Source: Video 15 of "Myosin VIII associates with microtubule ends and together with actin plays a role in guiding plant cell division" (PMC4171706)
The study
The authors use live imaging, mutants and an actin-depolymerizing drug in the moss Physcomitrella patens, and also tobacco BY-2 cells, to ask how the phragmoplast, the microtubule-based structure that builds the new cell plate, is guided to the cell edge.

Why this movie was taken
To image actin and microtubules together during cytokinesis. It shows one living moss protonemal cell (apical, per the caption); no drug treatment is stated. Three panels, left to right: Lifeact-mEGFP (actin filaments, grey), mCherry-Tub (microtubules, grey), and Merge (actin green, microtubules red, overlap yellow). Laser scanning confocal, a single focal plane, acquired continuously at 3.75 frames per second; the printed clock runs from 0 to 312 sec. Scale bar 5 µm.

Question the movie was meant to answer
Where is actin relative to the phragmoplast microtubules and the cell edge, and how do the two distributions change over time?

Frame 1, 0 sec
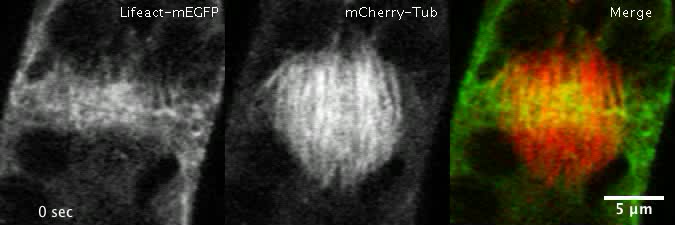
This moss cell is in early cytokinesis, building the wall that will separate its two daughters. Its phragmoplast consists of two opposing sets of microtubules, which in plants generally meet with their plus ends near the midplane. Vesicles delivered along them fuse there into a cell plate, and the array expands outward until the plate joins the parental wall. Actin and myosin VIII are thought to help steer that expansion to the correct cortical site, so the movie asks whether actin already lies between the microtubules and the cell edge, and how the two arrays change together.

At present the microtubules form a compact barrel, about as long as it is wide (roughly 10–11 µm), with bundles running along the division axis. No clear tubulin-poor midline divides it, suggesting a young phragmoplast, probably soon after its conversion from the anaphase spindle. The barrel has not reached the side walls; a few microns of cytoplasm remain on each side. Lifeact-labelled actin concentrates around the barrel's midzone, leaving its distal ends actin-poor, and continues as a meshwork beyond the microtubules to the cortex on both sides. Actin therefore already spans the gap the phragmoplast must cross, though one frame cannot show that it guides anything.

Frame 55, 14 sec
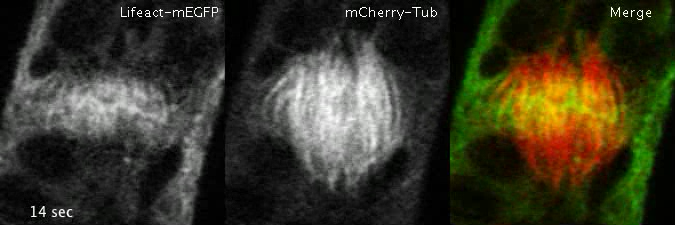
Actin is being remodelled within seconds, while the microtubule barrel keeps nearly the same length and width. Within the phragmoplast, Lifeact-labelled actin sharpens from a diffuse midzone haze into a band with a brighter, wavy line near the midplane and short filaments roughly parallel to the microtubules. This suggests actin is being bundled or gathered where the cell plate should form, although Lifeact cannot distinguish new polymerization from the rearrangement of existing filaments.

Between the barrel and the cortex on the right, the meshwork is more transient. A thin actin strand extends the midplane line toward the cortex at about 9 sec, but is no longer distinct by 14 sec, when this gap looks sparser. The strand may have disassembled, moved or left the single focal plane. Actin bridges thus seem to be short-lived links rather than fixed tracks. At the left flank, microtubule bundles bow outward and separate more clearly, but the barrel has not yet measurably advanced toward the wall.

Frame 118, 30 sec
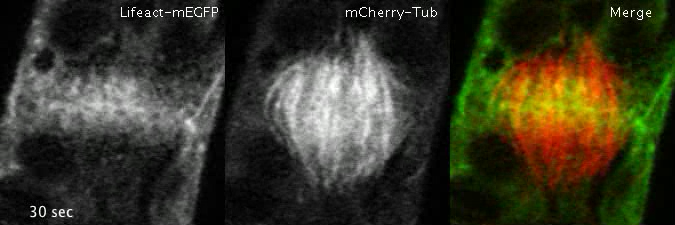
Actin is reorganizing most at the cell edge, where the right cortex gains a focused actin structure level with the phragmoplast's midzone. By about 17 sec, strands converge on this region. From about 22 sec a cable runs obliquely along the cortex, and by 25 sec it ends in a bright Lifeact focus that persists to 30 sec. The meshwork between barrel and focus has refilled, so the link lost by 14 sec was renewed, which supports rapid turnover. The focus could be where filaments are nucleated, bundled or anchored, perhaps at the future attachment site. Myosin VIII might contribute, but it is not labelled here.

Within the barrel, the bright wavy actin line did not consolidate steadily, as my last note implied: the band turned diffuse again, with only a faint midline now. Microtubule bundles are more distinct, but the dense barrel keeps its width and no clear midline gap has opened. Its periphery is already active, though. A short microtubule spike leaves the lower right flank at 16–18 sec, where the actin strands are converging, and a separate thin oblique microtubule reaches the right cortex at about 20–25 sec. Cortical actin and sparse microtubules are thus both remodelling before the dense array expands.

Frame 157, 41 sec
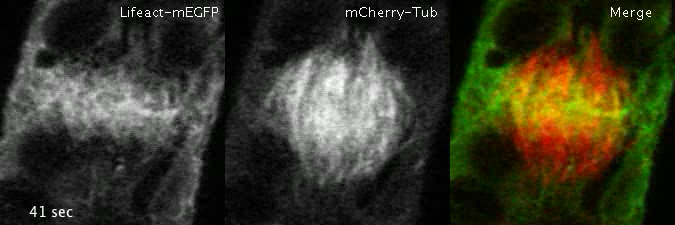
Actin order shifts from the cell edge back to the phragmoplast midplane. The cortical cable and its bright focus on the right come apart by about 34–36 sec, leaving a broader, patchier Lifeact meshwork along that cortex. The focus was therefore not a lasting anchor, which weakens my suggestion that it marked the attachment site, although it could have drifted out of the focal plane.

Within the right half of the phragmoplast, a short midline actin line visible at 33 sec becomes distinct again from about 38 sec and persists to 41 sec. It runs to the edge of the microtubules, with short filaments beside it roughly parallel to them, and fades into meshwork before the cortex. Actin is probably being repeatedly bundled or gathered where the cell plate forms. On the left, the meshwork between barrel and wall looks denser.

The dense microtubule barrel has not widened, but from about 33 sec thin strands leave its right upper shoulder and lower flank and lean toward each other across the gap, still more than a micron from the cortex. The barrel's lower end becomes blunter and its bundles less distinct, perhaps through microtubule turnover.

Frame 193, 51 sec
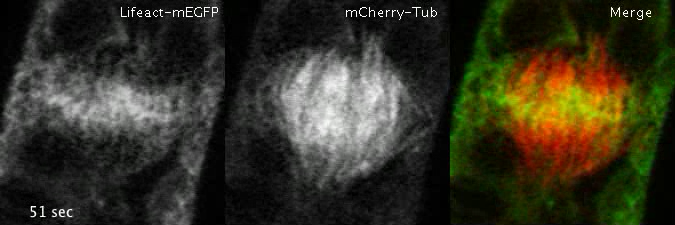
The phragmoplast's outlying microtubules now cross most of the right-hand gap, while actin becomes more confined to the midzone. By 46–51 sec a strand from the upper right shoulder and one from the lower flank converge to a point about half a micron from the right cortex, level with the midzone, although the dense barrel is no wider. Converging strands like these could be opposing sets meeting near the division plane. A short actin strand lies along the upper arm near the cortex at about 48 sec but soon loses definition, so the two polymers may briefly interact there; one focal plane cannot show contact or guidance.

On the left, the outward-bowed microtubules visible until about 46 sec fade, leaving a more compact flank. The periphery is therefore probably exploring and turning over rather than expanding on both sides.

The sharp midline actin line on the right broadens by 48 sec into a patchy band, another reversible bundling episode. Lifeact in both gaps falls by about a fifth between 41 and 51 sec while Lifeact in the barrel stays level, so bleaching is an unlikely cause; filament loss or a change of focus at the cell edge could explain it.

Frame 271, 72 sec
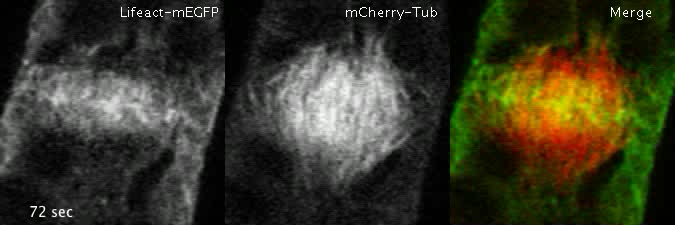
The phragmoplast is widening at its left fringe, its largest outward growth so far. Tubulin in the left gap is lowest near 55 sec. Bowed and short oblique microtubules then fill in along that flank, and by 72 sec sparse arcs lie still farther toward the left wall, raising the tubulin signal there by roughly 30%. The dense barrel gains only a few tenths of a micron. The right flank does not follow: the converging strands that reached toward its cortex break up by about 68 sec, leaving a few short arcs, so growth is uneven and may be reversible. Inside, the separate thick bundles give way to finer, more evenly spaced microtubules, probably through turnover and new nucleation.

Lifeact-labelled actin already occupies the space the left flank is entering, but it is sparse there, weaker than at 0 sec and not rising as the microtubules arrive. They therefore enter a region that contains actin without any local actin build-up coming first. On the right, short strands keep re-forming between barrel and cortex, and a bright actin focus appears at the microtubule edge by 72 sec. A sharply outlined dark pocket excluding both markers, probably vacuole, lies below this link, confining actin to a narrow cytoplasmic bridge.

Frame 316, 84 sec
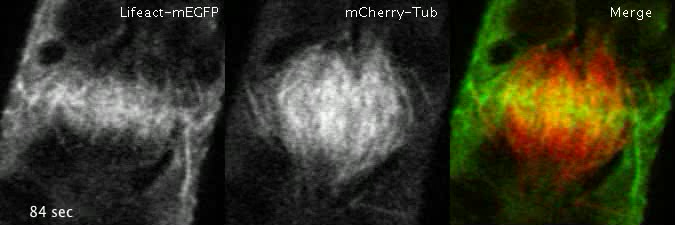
The phragmoplast keeps its new fringe of microtubules in the left gap, while its dense barrel stays about the same width. Tubulin there continues to rise gently, and by 84 sec a few oblique strands lie within about a micron of the left wall, separated from a compact barrel edge by a gap with fewer microtubules. Thin strands also appear near the right cortex. They may have nucleated outside the barrel or remain connected to it out of plane.

Actin in the left gap brightens only now, by roughly a quarter from 72 to 83 sec, after the first microtubules had entered. Local actin accumulation thus follows this advance rather than leading it, though thinner actin was present throughout. Lifeact forms a bright focus near the left cortex at 75–80 sec, then spreads into several strands joining the midzone band to the wall. On the right, an oblique link at 74 sec quickly breaks up. From 82 sec a long actin cable extends from the bridge along the probable vacuole's margin, with short strands reaching the cortex. Actin bridging persists while individual filaments are replaced, but guidance of microtubules remains unproven.

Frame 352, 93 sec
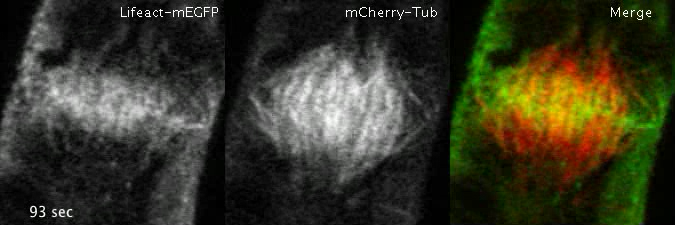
The phragmoplast is extending its midzone toward both walls, changing from a rounded barrel to a more pointed lens. On the left, outlying microtubules gather by 88–90 sec into a bright arc, and the gap separating them from the main array fills with bundles. By 93 sec short strands angle together close to the left cortex. On the right, oblique strands from the upper shoulder and lower flank converge just short of the cortex. Such converging microtubules could be opposing sets overlapping near the division plane, though their polarity is not visible here.

Actin changes on the same side: the long cable along the vacuole margin dissolves by about 91 sec, and by 93 sec a short, bright Lifeact strand spans from the midzone to the right cortex, at the level where the microtubules converge. That alignment fits actin-assisted steering but does not prove it. On the left, actin links to the wall thin as microtubules approach, while the midzone band becomes more diffuse, so a strong actin cable is not evident at every advancing edge.

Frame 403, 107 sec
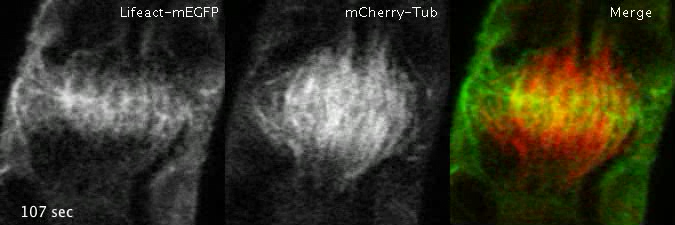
The phragmoplast's outlying microtubules briefly cross to the right cortex and then withdraw. From about 95 sec, strands from the upper right shoulder and lower flank meet at the cell edge. Until about 101 sec the lower strand spans the whole gap, ending within about 0.5 µm of the cortex beside a bright cortical actin strand. It shortens by 103–105 sec, leaving bowed bundles against the flank and a few short pieces near the wall, though the dense right edge stays a few tenths of a micron farther out. An actin link stood at nearly this level at 93 sec and was gone by 98 sec, so here actin came first, but contact cannot be shown and the microtubules were not held.

On the left, the dense edge recedes and a tubulin-poor gap reopens, yet the outlying arcs persist, and the gap loses only about a tenth of its tubulin by 107 sec. Such partial loss around a stable core fits dynamic instability.

Actin reorganizes most on the left. Lifeact forms a strand just inside the cortex by 100 sec, then a thin link to the midzone by 102 sec. By 105–107 sec a bright cable lines the cortex, and a focus at the dense microtubule edge sends fine strands toward it, bridging a gap that still holds sparse microtubules.

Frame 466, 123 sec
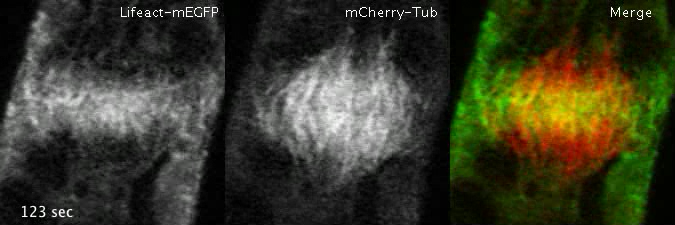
The phragmoplast's left flank is filling in again, this time within a cytoplasmic actin network that spans from wall to wall. Peripheral arcs thin by about 110–115 sec while the dense edge stays compact; from 118 sec bowed bundles reappear beside it, and by 123 sec fine oblique strands occupy most of the tubulin-poor gap. New nucleation along existing microtubules or regrowth could explain this. The right fringe grows as well: short oblique microtubules lie below the flank at 115 sec, and by 120–123 sec a strand from the upper shoulder slants to within about a micron and a half of the cortex.

Actin changes form faster. The left cortical cable and the focus facing it break up after 110 sec, a thin midline link spans the gap at 113 sec, and short strands then give way to a fine meshwork by 123 sec. Actin in this gap brightens from about 115 sec, together with the tubulin rather than clearly before it. On the right, a short bright filament at the microtubule edge at 113 sec is similarly replaced by meshwork. Midzone Lifeact, initially strongest toward the left, evens out across the barrel. Microtubules thus refill a region where actin stayed continuously present, though no single cable lasted long enough to serve as a fixed track.

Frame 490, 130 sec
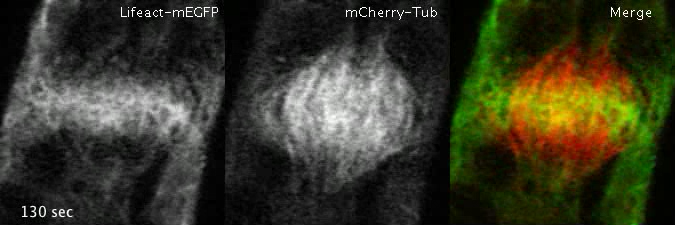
Actin gathers at the phragmoplast's right edge while the microtubule fringe on the left begins to thin. From about 127 sec, Lifeact-labelled patches accumulate where the midzone meets the right flank. By 129 sec they form a bright focus with short strands reaching toward the cortex above the probable vacuole, and by 130 sec the focus is more of an open mesh of loops. It overlaps the outermost bowed microtubules, so filaments are probably being bundled or nucleated at the leading edge, though movement into the focal plane could contribute. The right microtubule edge has crept outward and now lies roughly half a micron beyond its position at 84 sec, so this focus sits on a flank that is advancing slowly.

On the left, the bundles that refilled the gap persist to about 128 sec, then thin; by 130 sec the gap still holds arcs and has lost only about a tenth of its tubulin. A brighter actin link spans this gap at 128–129 sec and loosens into meshwork, so actin bridging does not prevent this thinning. Oblique tubulin strands at the lower right, clearest at 126 sec, also shorten or fade.

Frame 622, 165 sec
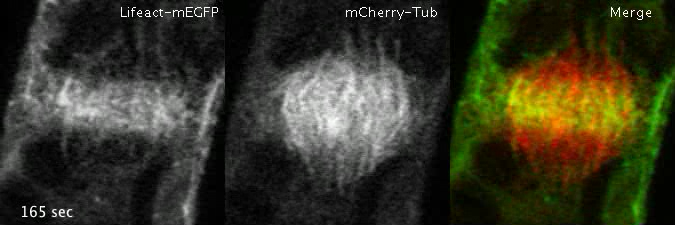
The phragmoplast is slowly changing proportion: compared with 0 sec, its dense array is about a micron wider and about a micron shorter along the division axis, although its edges hardly move within this half-minute. Actin meanwhile shifts from bridging the gaps to outlining the array's two boundaries, the cortex and the microtubule edge. The right-hand Lifeact focus of 130 sec disperses by about 142 sec. A bright strand joins the lower right flank to the cortex at 148 sec, and by 153 sec fine strands from both walls meet the midzone, making an almost wall-to-wall actin path. By 160 sec a cable is forming along the right cortex; at 165 sec it is long and bright, and the meshwork inside it is sparser. Filaments may have been bundled at the membrane, or a cortical cable may have entered the focal plane.

The right microtubule fringe is renewed rather than lost: bowed arcs outside the flank at 142–148 sec give way to shorter strands by 151–160 sec, and tubulin there stays level. On the left, a short actin strand runs along the outermost dense microtubules, and the outlying arcs, still faint at 160 sec, are largely gone by 165 sec. A nearly continuous actin path thus accompanied a maintained fringe on one side and a fading one on the other.

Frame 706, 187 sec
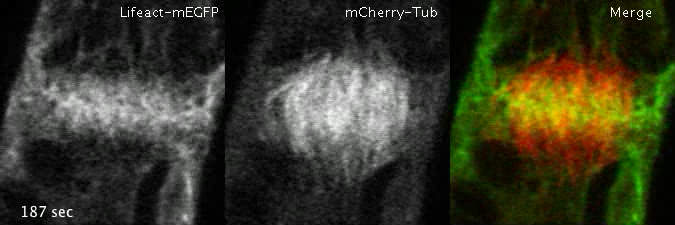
Actin returns from outlining the phragmoplast's boundaries to bridging both gaps, while the right microtubule fringe reaches its densest point so far and then thins. The cable on the right cortex and the strand along the left microtubule edge lose definition by about 169–173 sec, and Lifeact meshwork refills the right-hand bridge. A short strand appears there at 177 sec. By 184 sec a thin midline actin line runs from the midzone past the microtubules, nearly to the cortex, and at 187 sec it meets a short cortical cable. This rebuilt link suggests filaments are repeatedly bundled along the division plane, though single-plane imaging cannot exclude movement into focus.

Bowed and oblique microtubules outside the right flank converge toward the division plane at 173–180 sec, reaching within about a micron of the cortex, then mostly fade as the actin line sharpens. The line therefore follows this advance rather than preceding it, and does not immediately stabilize it. On the left, an oblique bundle emerges from the upper shoulder by 177 sec, brightens through 184 sec and still projects toward the wall at 187 sec beside fainter arcs. It enters actin-rich cytoplasm, but the dense barrel has not clearly widened.

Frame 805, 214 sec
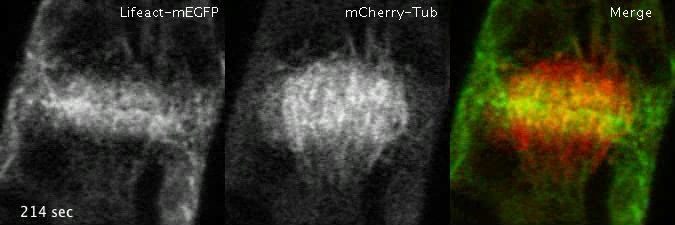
The phragmoplast's left shoulder bundle is remodelled into an arc alongside the flank, so the left fringe gains microtubules while the right one thins. The oblique bundle persists to about 197 sec. As it shortens, a bright curved bundle builds beside the dense edge at 200–208 sec, and thinner arcs appear close to the left wall at 204–210 sec. By 214 sec these outer arcs are faint and the curved bundle has broadened into a haze of fine microtubules that fills the gap next to the barrel. Tubulin in this gap remains roughly a tenth above its level at 187 sec. The dense barrel itself is blunter but little wider.

Actin bridging shifts from the right gap to the left. The right midline actin line brightens through 192–197 sec, then splits by 201 sec into oblique strands descending toward the cortex. These give way to patchy meshwork by 206–210 sec, and by 214 sec the gap is sparser, with a thin strand along the vacuole side. The link therefore lasted only about 15 sec, probably through filament turnover or rebundling. On the left, Lifeact strands connect cortex and midzone at 210–214 sec, as the adjacent midzone band brightens. This bridge sharpens after the microtubule arcs have formed, so it did not prepare their way as a cable.

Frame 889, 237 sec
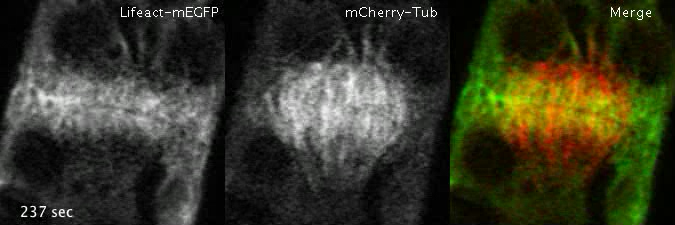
The phragmoplast's left flank thickens outward, beside a longer-lived midline actin link. Lifeact condenses by 216–222 sec into a bright line running from the left midzone past the dense microtubules. It varies in length and sharpness but stays near the division plane through 237 sec, ending in finer meshwork at the cortex. Actin is probably being bundled there repeatedly while individual filaments turn over.

The dense left edge bows outward from about 225 sec, and by 233–237 sec curved bundles lie roughly 0.7 µm beyond its position at 214 sec, making the barrel more lens-shaped. Sparse arcs already occupied this gap before the actin line formed, so the order fits actin-assisted consolidation of existing microtubules at least as well as actin leading them. Along the midplane, tubulin is now about a tenth dimmer than on either side, a sign that the two opposing microtubule sets are becoming distinct.

The right flank does not keep pace. An actin line reaches its cortex at 218 sec, then gives way to a short bright strand along the microtubule edge at 222–225 sec; by 237 sec only diffuse meshwork bridges the gap. A thin tubulin strand reaching toward this cortex at 225–229 sec does not last.

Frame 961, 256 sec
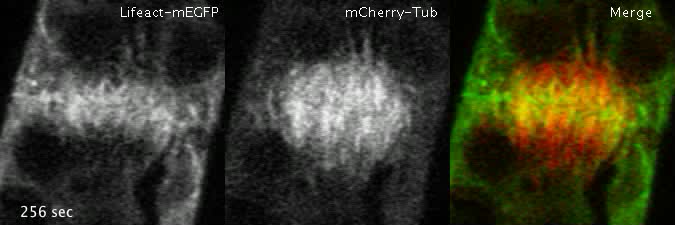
The phragmoplast loses most of its latest gain on the left, even though midline actin still bridges that gap. The bowed bundles beside the left flank thin after about 249 sec; by 256 sec a tubulin-poor gap separates the dense barrel from faint outlying arcs. The advance at 237 sec was therefore another reversible one. The left actin line shortens by 243 sec, is diffuse at 246 sec, then re-forms and reaches the cortex by 256 sec. Repeated rebuilding near the same level suggests the division plane is being re-marked, but this link does not stabilize microtubules by itself.

On the right, Lifeact condenses by 246 sec into an oblique bundle at the midzone edge that branches toward the cortex and along the probable vacuole. It breaks into patches by 249 sec, and by 256 sec a curved cable lies below the bridge, near the cortex. The right microtubule edge stays nearly fixed. The barrel's lower end becomes blunter as its tapering microtubules fade, probably through turnover.

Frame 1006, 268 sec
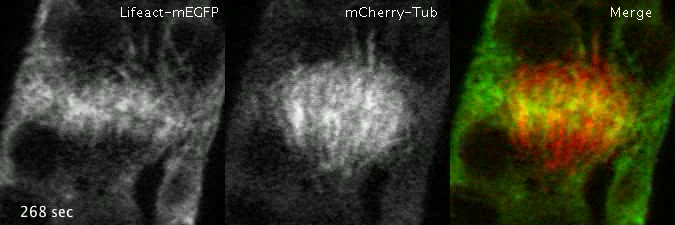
The phragmoplast's dense core stays the same width while its left fringe drops to its lowest density and the actin bridges to both walls loosen from lines into meshwork. On the left, the midline link is already diffuse by 258–260 sec. Lifeact gathers into a small focus with radiating strands near that cortex at 262 sec, then spreads into a broad, patchy network by 268 sec. The faint tubulin arcs there fade over the same period while the Lifeact signal hardly changes, so actin again outlasts the microtubules in this gap.

On the right, Lifeact outlines the lower microtubule flank at 258–260 sec and leaves a short bright strand at that edge at 264 sec. By 268 sec only fine oblique strands lead toward the cortex, and the curved cable below the bridge has broken up.

Inside the barrel, the actin band is only about 0.2 µm narrower along the division axis after 264 sec. That is no more than its usual fluctuation, so it gives no good evidence that filaments are being lost away from the midplane. A pair of microtubule bundles projecting from the upper end persists throughout, outlasting the lateral probes.

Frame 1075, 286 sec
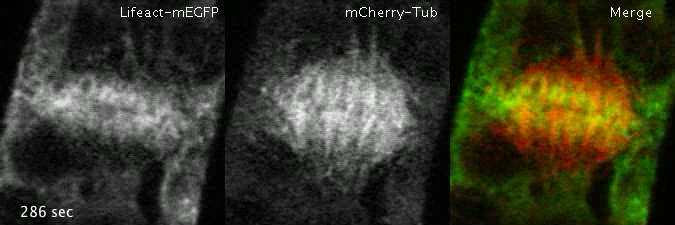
The phragmoplast is becoming a more ordered, slightly wider lens, with its actin briefly resolving into two layers. Around 274–280 sec the right flank sharpens to a point near the division plane, and a short oblique tubulin strand appears at its lower edge, then is largely gone by 283 sec. The brightest left bundles even out by 286 sec, leaving many regularly spaced microtubules and finer ones outside that flank. The total gain is probably under 1 µm, no larger than advances that reversed before.

On the left, Lifeact gathers into a midline strand at 277–280 sec, loosens at 283 sec, and by 286 sec forms a bright patch where the advancing edge meets the bridge to the wall. The right bridge stays patchy. From about 284 sec a thin actin-poor line partly divides the midzone band, nearly a tenth dimmer than the actin on either side. It lies level with the tubulin-poor midline, which makes it more likely to mark a real boundary between opposing filament sets. In other plant phragmoplasts both actin filaments and microtubules point their plus ends toward the midzone (PMC4410512), so this could be where the cell plate forms, but no membrane marker shows it and the line needs to persist.

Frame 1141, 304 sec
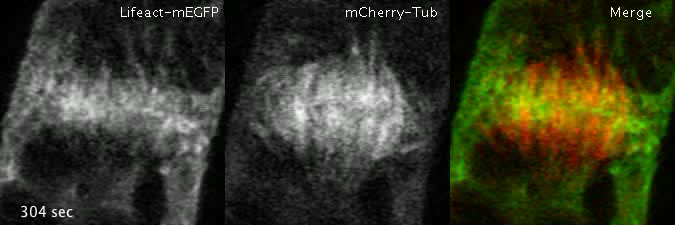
The phragmoplast is sending microtubules toward both walls again, and on the right they enter a newly rebuilt actin link. By 295 sec Lifeact forms a continuous strand from the lower right midzone to the cortex, turning along it as a cable. The strand becomes a smooth curve at 298 sec, then breaks into bright foci in the bridge by 304 sec. As it loosens, an oblique tubulin strand lengthens from the lower right flank at 300–301 sec and by 304 sec projects to about a micron from the cortex among these foci. That order would fit steering, but the same flank already carried short oblique strands at 280 and 289–292 sec, before this link formed, so the evidence is weak.

On the left, outlying arcs multiply from 289 sec and by 304 sec form nested curves most of the way to the wall, within broad actin meshwork that did not brighten beforehand. The half-height edge of the array moves out by about 0.7 µm there, though the densest core is no wider.

The actin-poor midline of 286 sec fades by about 290 sec, so on its own it is poor evidence for a cell plate. The tubulin-poor midline persists and deepens to about 13%, a better sign that opposing microtubule sets now face each other across the midplane.

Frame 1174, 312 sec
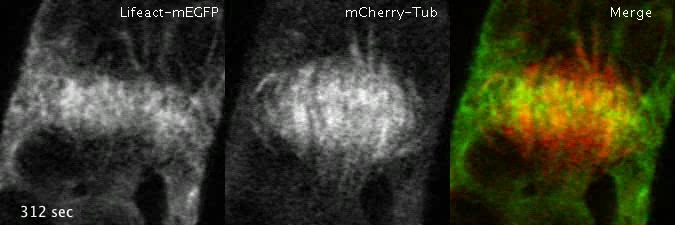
The phragmoplast ends the movie still short of both walls, as a lens with probing microtubules on each side and actin bridging the remaining gaps. On the right, the oblique tubulin strand that entered the rebuilt actin link stays distinct to about 310 sec and only then fades. Finer strands from the upper shoulder join it from about 305 sec, and by 312 sec the flank bulges slightly toward the cortex. Lifeact there forms an oblique bundle by 307 sec, contracts to a bright patch at the microtubule edge by 310 sec, then spreads as the flank bulges. Actin is probably rebundled at this leading edge, but the gain is too brief to call expansion.

On the left, the outer arcs gained by 304 sec are still in place, and the one at the upper shoulder, already bright by 304–308 sec, stands out as a distinct curved bundle by 310–312 sec, within actin meshwork.

Overall, actin occupies the midzone and gaps throughout while its links turn over within seconds. That suits a renewable guide, but this movie does not establish causation or lasting attachment.

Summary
The phragmoplast is a two-sided microtubule array that, in plants generally, delivers vesicles to a growing cell plate and must reach the parental wall. In this moss cell it starts at 0 sec as a barrel about 11 µm wide and 11 µm long. Actin already fills its midzone and the cytoplasm on both sides out to the cortex.

For five minutes the microtubules probe those gaps with arcs and oblique strands. On the right, strands from the upper shoulder and lower flank repeatedly converge toward the cortex (about 46–55, 93–101 and 173–180 sec). At 95–101 sec one ends within about 0.5 µm of it before withdrawing. On the left, a fringe builds from 58 to 95 sec, thins only slowly, with a partial recovery at 118–128 sec, is low again by 175 sec, and rebuilds twice, at about 200–237 and 290–312 sec. Actin bridges are renewed within seconds, as lines, foci or meshwork, with a longer-lived left midline link at about 216–237 sec.

By 312 sec the array is a lens, shorter along the division axis (roughly 9 µm) and about 1.5–2.5 µm wider, depending on how much fringe is counted. The dense right edge accounts for some lasting gain, perhaps half a micron, most of it between about 90 and 145 sec. A shallow tubulin-poor midline, at most a few percent dimmer at first, deepens to about 13%. Neither flank has lastingly attached to the wall.

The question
The movie answers the question partly. It answers location clearly: actin is concentrated at the phragmoplast midzone, is sparse at the distal microtubule ends, and extends beyond the microtubules to both cortices (0, 72, 130, 237 and 312 sec). Microtubules therefore grow into space that actin already occupies.

It does not show a consistent order in time. An actin link preceded the right strand that reached the cortex at 95–101 sec. But left fringe growth at 58–75 sec began while actin in that gap was at its sparsest, arcs filled the left gap from 200 sec before the midline link formed, and left growth at 290–300 sec followed no rise in actin. Actin and tubulin signals in the gaps show no reliable lead of one over the other. Links at 165, 187 and 256 sec brought no lasting expansion, so actin bridging is not sufficient for advance. The study's companion drug-treatment movie is captioned as showing that peripheral microtubules need actin to be efficiently incorporated; this one untreated cell, in one focal plane, cannot test that or show steering.

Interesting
1. The phragmoplast shortens along the division axis by about 1.7 µm while widening and gaining a tubulin-poor midline. This could be maturation, with distal microtubules lost, new ones added at the edge and opposing sets becoming distinct. I am fairly sure of the shape change, less of its cause; focal drift could contribute. Test with z-stacks, a plus-end marker, a membrane dye and tubulin photobleaching.

2. Peripheral microtubules repeatedly reach toward the cortex and vanish while the core survives, even after coming within half a micron of the right cell edge. They may need capture at the cortex or stabilization by overlap with opposing microtubules. The reversals are clear; the mechanism is a guess. Test by tracking plus ends with an overlap marker such as MAP65, with and without actin depolymerization.

3. Thin Lifeact strands coincide with microtubule bundles projecting from the upper end from about 229 sec onward. Bleed-through is unlikely to explain this, because equally bright microtubules at the lower end carry no matching Lifeact signal. They could form a second actin–microtubule link, perhaps toward a daughter nucleus, or simply share a narrow strand of cytoplasm between vacuoles. Test with a free cytoplasmic marker, a nuclear marker and myosin VIII imaging or mutants.

